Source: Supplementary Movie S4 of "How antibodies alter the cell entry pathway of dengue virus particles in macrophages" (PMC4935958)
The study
The authors add dengue virus particles, with or without bound antibodies, to living P388D1 cells (a mouse macrophage-like line), and use live imaging, inhibitors and mutant proteins to study how the particles enter.

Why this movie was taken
It is the negative control for the live-actin movies. The cells received only HNE buffer: no virus and no antibody. They were electroporated with eYFP-tagged human β-actin (green; brighter where there is more labelled actin). No other channel is described for this movie. Single panel, one focal plane, spinning disk confocal, 63x objective, one image every 4.5 s. The legend states a sequence of 250 frames (about 19 min); the file has 257, so the exact length is slightly unsure. No clock or scale bar is visible in the frames seen, and the time between buffer addition and the first frame is not stated.

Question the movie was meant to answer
How do the cell's outline and its actin behave over time when no virus or antibody is added?

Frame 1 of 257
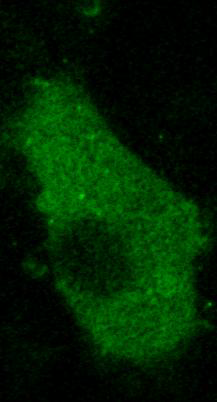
This macrophage-like cell, a P388D1 cell given only buffer, is spread and elongated, with its actin machinery at what is probably its resting level. Its eYFP-β-actin reports both unassembled monomers and filaments. The even signal through the cytoplasm suggests a large soluble pool mixed with fine filaments that this focal plane cannot resolve. The nucleus lies off-centre near one flank and contains much less labelled actin, so it appears as a dim oval.

In macrophages generally, Arp2/3 and formins draw on this monomer pool to build ruffles, filopodia and phagocytic cups, while cofilin and myosin II take apart and contract the network. Fc receptors bound by antibody-coated particles can strongly trigger such assembly. Without virus or antibody, this cell shows how much its outline and actin change on their own, the baseline for judging virus-induced protrusions.

At the start, the cell has no dominant ruffle or cup. Its actin is concentrated only in a few small puncta, perhaps endocytic patches or small adhesions, and along short edge segments at the narrow end. A rounded bulge near the nucleus could be a bleb or small ruffle. The faint curved structure just outside that flank may be a protrusion looping through the focal plane or a shed fragment; one frame cannot tell.

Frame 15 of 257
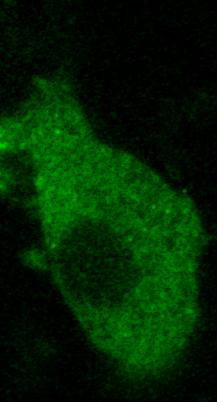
Within about a minute, and with only buffer added, the cell builds a protrusion from its narrow half, so its resting actin is far from static. An arm extends sideways from the nuclear flank and leaves the field, with labelled actin concentrating toward its visible outer part. That enrichment suggests local filament assembly, probably Arp2/3-driven ruffling, though thicker or folded cytoplasm could add to it. A second actin-rich patch beyond the gap may be the same arm curving back into view, or a neighbouring cell.

Meanwhile the opposite side of the narrow half draws inward into a waist, perhaps through myosin II contraction or cytoplasm shifting into the arm. The bulge near the nucleus flattens within the first half-minute, fitting a short-lived bleb or ruffle. The curved structure beside the nucleus becomes a compact lobe almost touching the flank, which favours a protrusion over a shed fragment. Most puncta do not persist between sampled frames, arguing against stable adhesions.

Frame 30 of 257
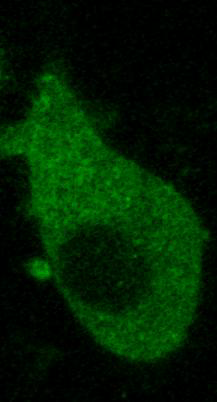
The cell now withdraws its broad end while remodelling what it has built. The broad rim draws in by about a fifth of the nuclear diameter, mostly in the first half minute, and its blurred fringe sharpens. The narrow tip barely advances, so this is more than a redistribution along the long axis. Rear-like contraction would fit, although a change in cell height could contribute because the nucleus also looks darker against the cytoplasm.

The sideways arm stays attached, but its visible outer part loses its concentrated actin by about 35 s into the interval and the arm then slims. This fits a short assembly burst giving way to filament turnover, although the enriched region could also have moved out of view or focus. The separate patch beyond the gap fades too.

Meanwhile the narrow end tapers to a point with slightly more actin at its tip, perhaps a small ruffle or retracting edge. A dense patch on its opposite flank appears for a few images and is gone about 14 s later, so brief local assembly probably occurs without virus.

The lobe beside the nucleus rounds up and brightens. Filament assembly, contraction or better focus could explain this, and its attachment is unclear.

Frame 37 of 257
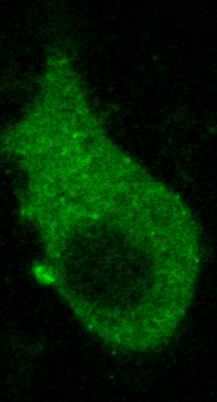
Over about 30 s the cell redistributes its body toward the narrow end. The tip thins and advances while the broad rim draws in slightly, mostly in the middle of the interval, and the tip is blunter again by the end. Neither side forms a dense actin band, so weak leading-edge assembly, with contraction or cytoplasmic flow, probably suffices. The lobe beside the nucleus moves slightly the other way, which argues against simple stage drift.

The sideways arm's outer part narrows and fades, leaving a broad, tapering corner, and the flank below it becomes scalloped with a small knob, as expected of a retracting edge.

The lobe now abuts the flank and its labelled actin resolves into dense spots. Its progressive brightening favours filament assembly or contraction within a protrusion, although better focus remains possible and a shed fragment being drawn in is not excluded. Cytoplasmic puncta mostly fail to persist between images, so they may be brief actin patches or noise.

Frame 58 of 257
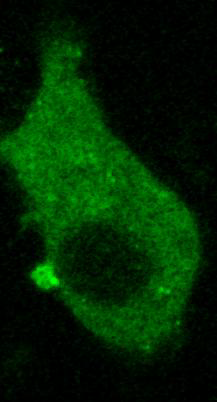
Over about 95 s the cell concentrates its remodelling at its edges, most clearly in the lobe beside the nucleus. The lobe stays against the same part of the flank while it enlarges from an elongated body into a rounder one. Its labelled actin forms a brighter rim around a dimmer centre, with a dense spot on the cell-facing side by the end. Cytoplasmic brightness changes little, so a local increase in filaments is more likely than a general focus change. A folded ruffle or a bleb gaining an actin cortex would both fit, and so would a small cup formed without virus, but continuity with the cell remains unproven.

The narrow end lengthens early, then ends blunter with a small side spur, consistent with modest assembly at its tip. The sideways arm remains a broad corner, and the knob below it persists as a short spike, so retraction there has slowed. The broad end becomes more angular as its outer flank flattens, perhaps through cortical tension. Cytoplasmic puncta still mostly do not persist.

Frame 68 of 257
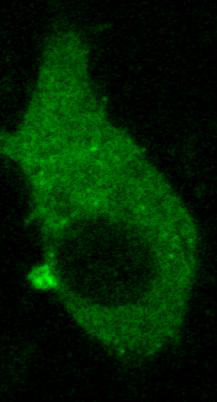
The cell reshapes its narrow half over these 45 s while leaving the lobe beside the nucleus in place. Below the sideways arm the flank pulls in steadily from about 15 s onward, turning the broad corner into a narrower, necked arm, so the retraction that had seemed to slow has resumed. Myosin II contraction or cytoplasm draining from the arm's base would both fit. The narrow end loses its side spur early, then becomes wider and blunter. A thin process beside its tip is clearest at the end and could be a filopodium or a retraction fibre.

The lobe hardly grows, but its dense actin shifts from one spot facing the cell to several patches around dimmer gaps. Filaments there are probably turning over or folding rather than simply accumulating, and the lobe shows no sign of being engulfed or released.

A faint actin-rich patch persists beside the nucleus, unlike the fleeting puncta; centrosomal or Golgi-associated actin is one possibility, thicker cytoplasm another.

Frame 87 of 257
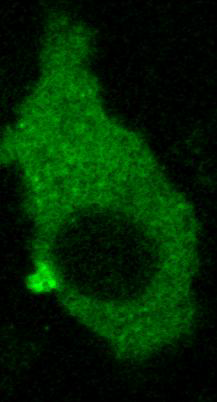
The cell extends its narrow end again, over about 85 s, and its nucleus follows, moving nearly a tenth of its diameter toward that end. The lobe keeps its place, so the whole field is not drifting; cytoplasmic flow or forces on the nucleus from the cytoskeleton would fit. From about 40 s a dim, broad extension grows past the old tip without a dense actin front. It carries less signal than the cytoplasm behind it, as expected of a thin lamella-like sheet, though part of it may lie out of focus.

At the same time a squared bump pushes out of the flank opposite the arm, then smooths away by the end. On the arm's side, nearer the narrow end, a thin process spans the gap between the flank and the field edge from about 20 to 65 s and carries a dense actin spot for part of that time. It could be this cell's filopodium or a neighbour's process. The arm's neck thickens again and the spike below it disappears, probably through renewed cytoplasmic flow.

The lobe's dense actin still shifts around dim gaps. By the end an actin-rich bridge seems to join it to the flank, favouring an attached, folded protrusion, although overlap could mimic this. The patch beside the nucleus is no longer distinct by the end, weakening the idea of stable centrosomal or Golgi-associated actin.

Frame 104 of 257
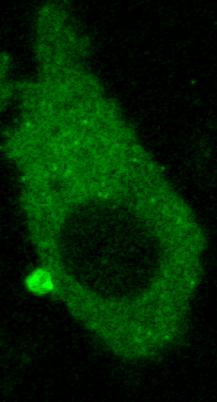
The cell draws its old sideways arm back into a blunt bulge over about 75 s, while a new contact forms nearer its narrow end. From about 45 s a patch appears at the far side of the gap there, and a thin process then links it to the flank. The patch is seen before the link and carries more label, so a neighbour's process touching the cell is at least as likely as a new protrusion of this cell. Beyond it, the broad extension at the narrow end becomes a slimmer, pointed tip, and the opposite flank straightens, perhaps under cortical tension. The nucleus continues slowly toward the narrow end.

The lobe beside the nucleus stays lobulated for most of the interval, then compacts into a rounder body with dense actin around a dimmer interior. Contraction or refolding of its cortex would fit. The apparent bridge is no longer distinct, which weakens the earlier case for attachment. Between the nucleus and the old arm, a small dim spot persists through at least the last 25 s, so it is probably a vesicle or vacuole excluding actin rather than noise.

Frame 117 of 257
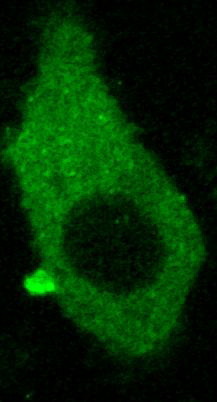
The cell loses its newest side contact and gathers its narrow half into a smoother cone, over about 60 s. The thin process linking it to the outlying patch fades within about 10-20 s, while the patch stays beyond the gap, and the patch is gone by about 30 s. A simple retraction should have drawn the patch toward the flank, so this order favours a neighbour's process withdrawing, although loss of focus could look similar.

Later the narrow end becomes blunter and its brighter part draws back, leaving only a faint fringe at the tip. Cytoplasm flowing back from a thinning extension would fit, with no dense actin front needed.

The lobe beside the nucleus keeps its place but flattens and widens, and its dim gaps largely fill with labelled actin. Folding, contraction or further assembly are all possible, and its attachment remains unproven.

The dim spot near the nucleus persists through the whole interval, moves slightly toward the narrow end and stays distinct. That persistence supports a vacuole or large vesicle that excludes actin. It was already inside the cell when first seen, so its origin, including any uptake, is unknown.

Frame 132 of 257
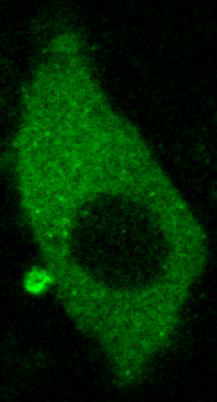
Over about 70 s the cell turns its broad end into a second pointed pole while its narrow end draws back. A faint, thin process leaves the blunt rim at about 20-35 s, and labelled cytoplasm then fills in behind it until the whole end tapers. That order fits a thin protrusion forming first and cytoplasm flowing in after it. Only small spots of actin appear near the new tip, so weak assembly seems enough. The opposite tip shrinks to a small knob with a dim fringe, and the old arm's bulge smooths away. With the nucleus shifting only slightly and the lobe in place, this is probably a shift of cytoplasm between poles, reversing the earlier flow.

The lobe reopens from a filled mass into an actin-rich ring around a dim centre, with a short stalk toward the flank, so its earlier filling was reversible. Filament turnover or unfolding could explain this, and its attachment remains unproven.

The earlier vacuole-like spot fades by about 30 s. A second small dim spot appears at about 10-15 s in the strip of cytoplasm between the nucleus and the lobe's flank, and moves a short way toward the lobe. It starts inside the strip, well away from the lobe, so it does not show uptake from the ring; a vesicle moving within the cytoplasm or into the focal plane would fit.

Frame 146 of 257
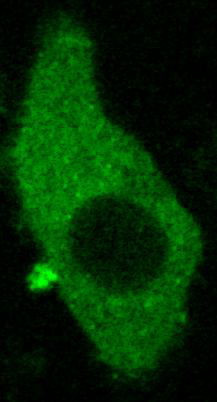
The cell now fills out both poles over about 63 s. At the narrow end, the small knob widens into a column from about 20-30 s onward and its labelled cytoplasm advances into the faint fringe, while the flank beside it becomes concave. The pointed pole at the other end broadens and is rounded by about 55 s. Because both ends gain area together, the earlier idea of cytoplasm simply shifting between poles is too simple; contraction of the flanks or a change in cell height probably contributes. Neither end shows a dense actin front, so assembly there is weak or too thin to resolve.

The lobe keeps its ring for about 20 s, then its centre fills and the body breaks into irregular actin-rich patches. Folding or collapse of a ruffle, with filament turnover, would fit. The vesicle-like dim spot between the nucleus and this flank persists for about 50 s and then fades. It was present before the ring filled and shows no movement out of the lobe, so it is not evidence of a closing macropinosome. The lobe's dense stalk keeps facing the flank and now touches or overlaps it, modestly favouring attachment.

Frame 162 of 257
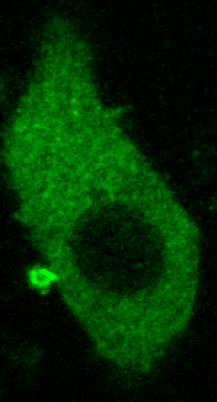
Over about 72 s the cell turns from filling its poles to remodelling its flanks. The narrow end's column thins into a fainter cone, while the nearby flank that once carried the sideways arm swells outward. Cytoplasm pushed back from the tip could feed that bulge, though a height change could contribute. On the opposite flank, faint specks lie just off the edge from about 50 s, and a short, branched spur joins them by the end. It is probably a filopodium or small ruffle rising into the focal plane, assembled without virus. Closer to the broad end, the same flank smooths into a convex curve.

The lobe beside the nucleus first compacts, then reopens; by about 50 s a clear actin-rich rim surrounds a dim centre. This second reopening suggests a persistent fold or cortex-lined bleb with repeated filament turnover, rather than a macropinosome closing once. Its tapered stalk still meets the flank, adding modest support for attachment.

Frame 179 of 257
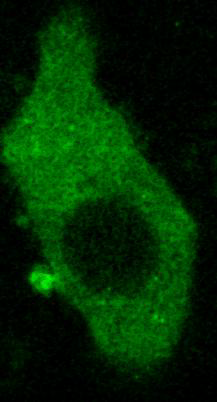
The cell draws in the flank around the lobe over about 76 s while its nucleus moves toward that same flank, by about a tenth of the nuclear diameter. From about 20-40 s the flank becomes concave on both sides of the lobe, more deeply toward the broad end. The strip of cytoplasm between nucleus and flank narrows by about a third, more because the nucleus approaches than because the edge retreats. The lobe stays put, linked by a tented bridge as dim as the cytoplasm. Flank contraction against a tether or adhesion would do this. This gives the clearest sign yet that lobe and cell are joined, though a fragment stuck to the membrane could also hold the flank.

The lobe keeps its actin-rich rim until about 63 s, then its centre partly fills and the rim breaks into patches. This is another reversible refolding or filament turnover, without visible uptake.

The spur on the opposite flank broadens into a faint veil by about 27 s and is smoothed away by the end, so it behaves more like a small ruffle than a stable filopodium. The narrow end meanwhile refills into a blunt column, still without a dense actin front.

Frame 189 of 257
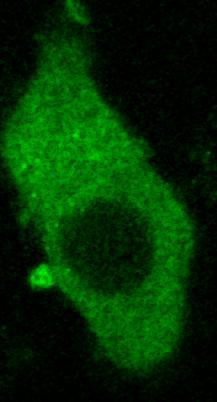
The cell draws labelled cytoplasm back from its narrow end over these 45 s, while an actin-rich strand appears just beyond it. From about 20 s the strand enters at the field edge near the faint fringe, then lengthens and broadens into a hook as the blunt column becomes a dimmer cone. It is brighter than the nearby fringe, unlike the earlier actin-poor extensions there, so bundled filaments or a folded ruffle are likely. It could belong to the thinning tip or to a neighbour's process, because its far end lies out of view.

The lobe beside the nucleus reopens again by about 20 s into an actin-rich rim, briefly fills, then shows dim gaps between dense bars. This supports repeated refolding or filament turnover rather than uptake. The flank toward the broad end partly straightens and lies closer to the lobe, so the earlier indentation was reversible. A short spur on the same flank, nearer the narrow end, lengthens slightly and then fades, fitting a small protrusion formed without virus.

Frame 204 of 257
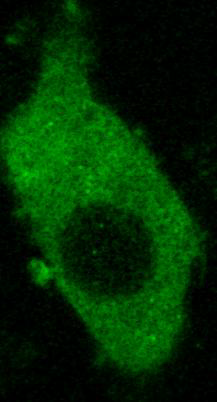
The cell now raises a short-lived ruffle on one flank while the lobe on the other side of the nucleus loses much of its labelled actin. On the flank opposite the lobe, a faint spur appears by about 10 s, becomes actin-rich by about 20 s, then opens into a curved loop by 35-45 s and thins to a faint remnant. That rise and fall fits a burst of assembly, probably Arp2/3-driven, followed by disassembly or folding back, though movement through the focal plane could contribute.

The lobe shrinks and dims from about 20 s, far more than the cytoplasm, so filament loss or partial movement out of focus is likelier than bleaching. It ends as a small, open, cup-like fold with a cytoplasm-like bridge to the flank, adding support for attachment. No vesicle is seen entering the cell.

At the narrow end, the hooked strand is gone by about 35 s, so it was no stable extension. The end then forms a necked column as its shoulder bulges.

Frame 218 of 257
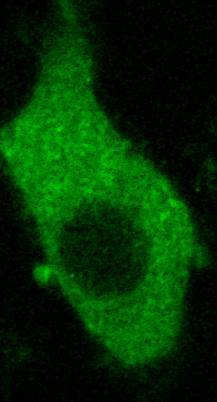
The cell ruffles again on the flank opposite the lobe, at about the site where the previous loop faded. From that faint remnant an actin-rich spur rises by about 22 s, rounds into a rim around a dim centre by about 31 s, then dims to a low bump by the end. This recurrence suggests that local signalling or a membrane fold keeps favouring assembly there. The rim resembles a macropinocytic cup, but no vesicle is seen entering. A smaller loop on the same flank, closer to the narrow end, also appears and fades within about 20 s, so cup-like shapes are part of this cell's activity without virus.

The lobe stretches briefly along its bridge, then compacts into a rounder body that stays linked to the flank, consistent with a tethered, contractile fold.

Meanwhile the narrow end's neck broadens into a cone as one shoulder flattens and the other becomes a pointed corner. Cytoplasm moving back into the neck, with flank contraction, would fit.

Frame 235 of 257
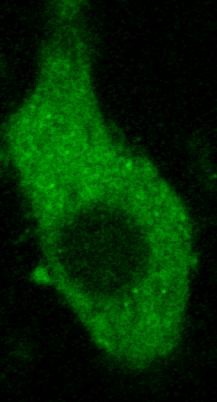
The cell draws in its shoulder and leaves a waist between its narrow half and the nucleus-containing body, over about 76 s, while cytoplasm refills the narrow end's neck. The neck's label rises from about 15 s onward and is kept to the end. The pointed corner, on the old arm's side, pulls back into a rounded edge, and the opposite flank becomes notched. Cortical contraction squeezing cytoplasm into the neck would fit, with no dense actin front needed.

In that notch a ragged fringe appears by about 27 s and remains faint, probably a weak ruffle. The site that ruffled twice before keeps only a low bump with short spikes, so its activity is intermittent.

Beside the nucleus, on the side facing the narrow end, labelled actin gathers into a compact patch from about 27 s. It is strongest at about 40-55 s and weaker, but still distinct, at the end. Staying at one site for about 50 s makes it more than a passing punctum. In resting lymphocytes, Arp2/3 assembles actin around the centrosome beside the nucleus (PMC4802043); something similar is possible here, as is thicker cytoplasm, and neither implies uptake.

The lobe flattens, dims, then compacts again. Its link to the flank shifts from its narrow-end side to its broad-end side, as if it swivels on a flexible tether, but no engulfment is visible.

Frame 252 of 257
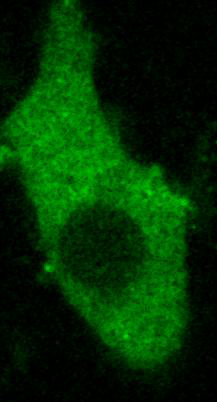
The cell keeps making brief ruffles, but its active edge shifts along the flank opposite the lobe. In the notch, the faint fringe becomes an actin-rich strand by about 35 s, set off from the flank by a dim gap, then shrinks to a haze by the end. This fits a ruffle assembling and then folding back or disassembling. From about 50 s the neighbouring flank beside the nucleus sharpens into an actin-rich corner, while the site that ruffled twice before smooths out. A local rise in assembly, with cortical tension straightening the flank beyond, would fit.

The lobe flattens and dims from about 27 s and is only a faint remnant against the flank for the last 25 s or so. One dense spot flashes there in the last two images, too briefly to show what the lobe is becoming. Filament loss would fit, as would the fold moving out of focus; no vesicle is seen moving inward.

Cytoplasm goes on filling the narrow column. From about 35 s an actin-rich patch grows below the shoulder at the limit of the field, possibly a neighbour's. Without virus, this cell's outline and actin are continually remodelled, so a brief ruffle or cup alone would not demonstrate a response to virus.

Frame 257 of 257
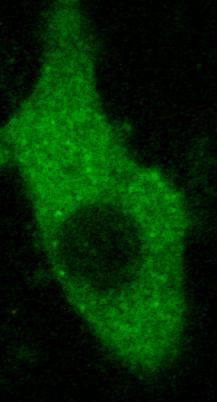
The cell ends the recording by relaxing its recent edge activity, over about 22 s. The actin-rich corner beside the nucleus loses its dense label within about 10 s and is rounded by the end, consistent with filament disassembly and the cortex smoothing over. In the notch, the haze becomes a small, faint fold that never gains dense actin, so this is at most a weak ruffle. The actin-rich patch below the shoulder also fades somewhat. The narrow column and broad end show no clear change beyond image-to-image variation.

The lobe's dense spot is gone within one image (about 4.5 s), while its faint remnant stays just outside the flank. So brief a spot cannot separate filament turnover from a fold passing through the focal plane, and it is not evidence of the lobe being drawn in. A small spot lies just inside the flank in the last image only. It cannot be followed back to the lobe, so it is not evidence of uptake.

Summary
A buffer-only macrophage-like cell keeps remodelling its edge over about 19 min. In the first 3 min its broad end withdraws while its narrow end begins to extend. The nucleus then moves about a third of its diameter toward the narrow end over the next 6-7 min, and later partly returns, so the cell shifts internally without leaving its site. A sideways arm with transient actin enrichment, present within 1 min, is withdrawn by about 8 min. The narrow end repeatedly thins and refills, and the broad end becomes pointed at about 10 min, then rounds again. These ends lack a dense actin front, so cytoplasmic flow and myosin II contraction probably contribute.

A faint lobe beside the nuclear flank becomes actin-rich by about 3 min and goes on enlarging. It alternates between patches, filled masses and rims until about 14 min, then dims to a faint remnant. Filament turnover within an attached fold fits best, but attachment is unproven and focus could contribute. From about 12 min the opposite flank raises brief protrusions and ruffles, probably Arp2/3-driven, which last tens of seconds.

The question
Without virus or antibody, this cell's outline and actin change continually but locally and mostly reversibly, in line with the constitutive ruffling known in unstimulated macrophages (PMC4823870). Frames 1, 68, 132 and 257 show the ends and flanks changing shape while the cell remains spread. Frames 58-189 show sustained actin enrichment in the lobe, and frames 162-252 show transient protrusions and ruffles, some cup-like. No vesicle was seen entering, although dim, actin-excluding spots inside the cell persisted for a minute or more (frames 98-144), their origin unseen.

The movie answers clearly for this cell, but only partly as a baseline: it shows one cell in one plane, with parts leaving the field. In the companion recording with antibody-coated virus (Movie S2), ruffles look larger and denser with actin, but a brief ruffle or cup alone cannot demonstrate a virus response; frequency, size and particle association must be compared across cells.

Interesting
1. The lobe repeatedly opens and fills over about 10 min without visible uptake (frames 58-189). It could be a tethered ruffle, a bleb with an actin cortex, or a stuck fragment. I am moderately confident that it is attached. Its brightness broadly follows how dark the nucleus looks, so a slow focus or height change may contribute. Its early growth (frames 37-58) and late dimming happen with little nuclear change, which favours real gain and loss of actin. A membrane dye with fast z-stacks would test continuity; photobleaching would measure turnover, and fluorescent dextran would reveal uptake.

2. The flank opposite the lobe ruffles twice at about the same site, roughly 1 min apart (frames 189-218). A local signalling hotspot or persistent fold could favour assembly there. Confidence is low, because two events may be chance. Rac or PIP3 sensors, Arp2/3 inhibition and mapping of ruffle sites in many cells would test this.

3. The ends advance without a dense actin front (frames 78-87 and 118-146), and the nucleus shifts along with them early on. This could mean pressure-driven flow into thin extensions, or a filament network too thin to resolve. Confidence is moderate for the pattern and low for the mechanism. Co-imaging a soluble volume marker with a filament probe, with myosin II or Arp2/3 inhibited, would separate these.

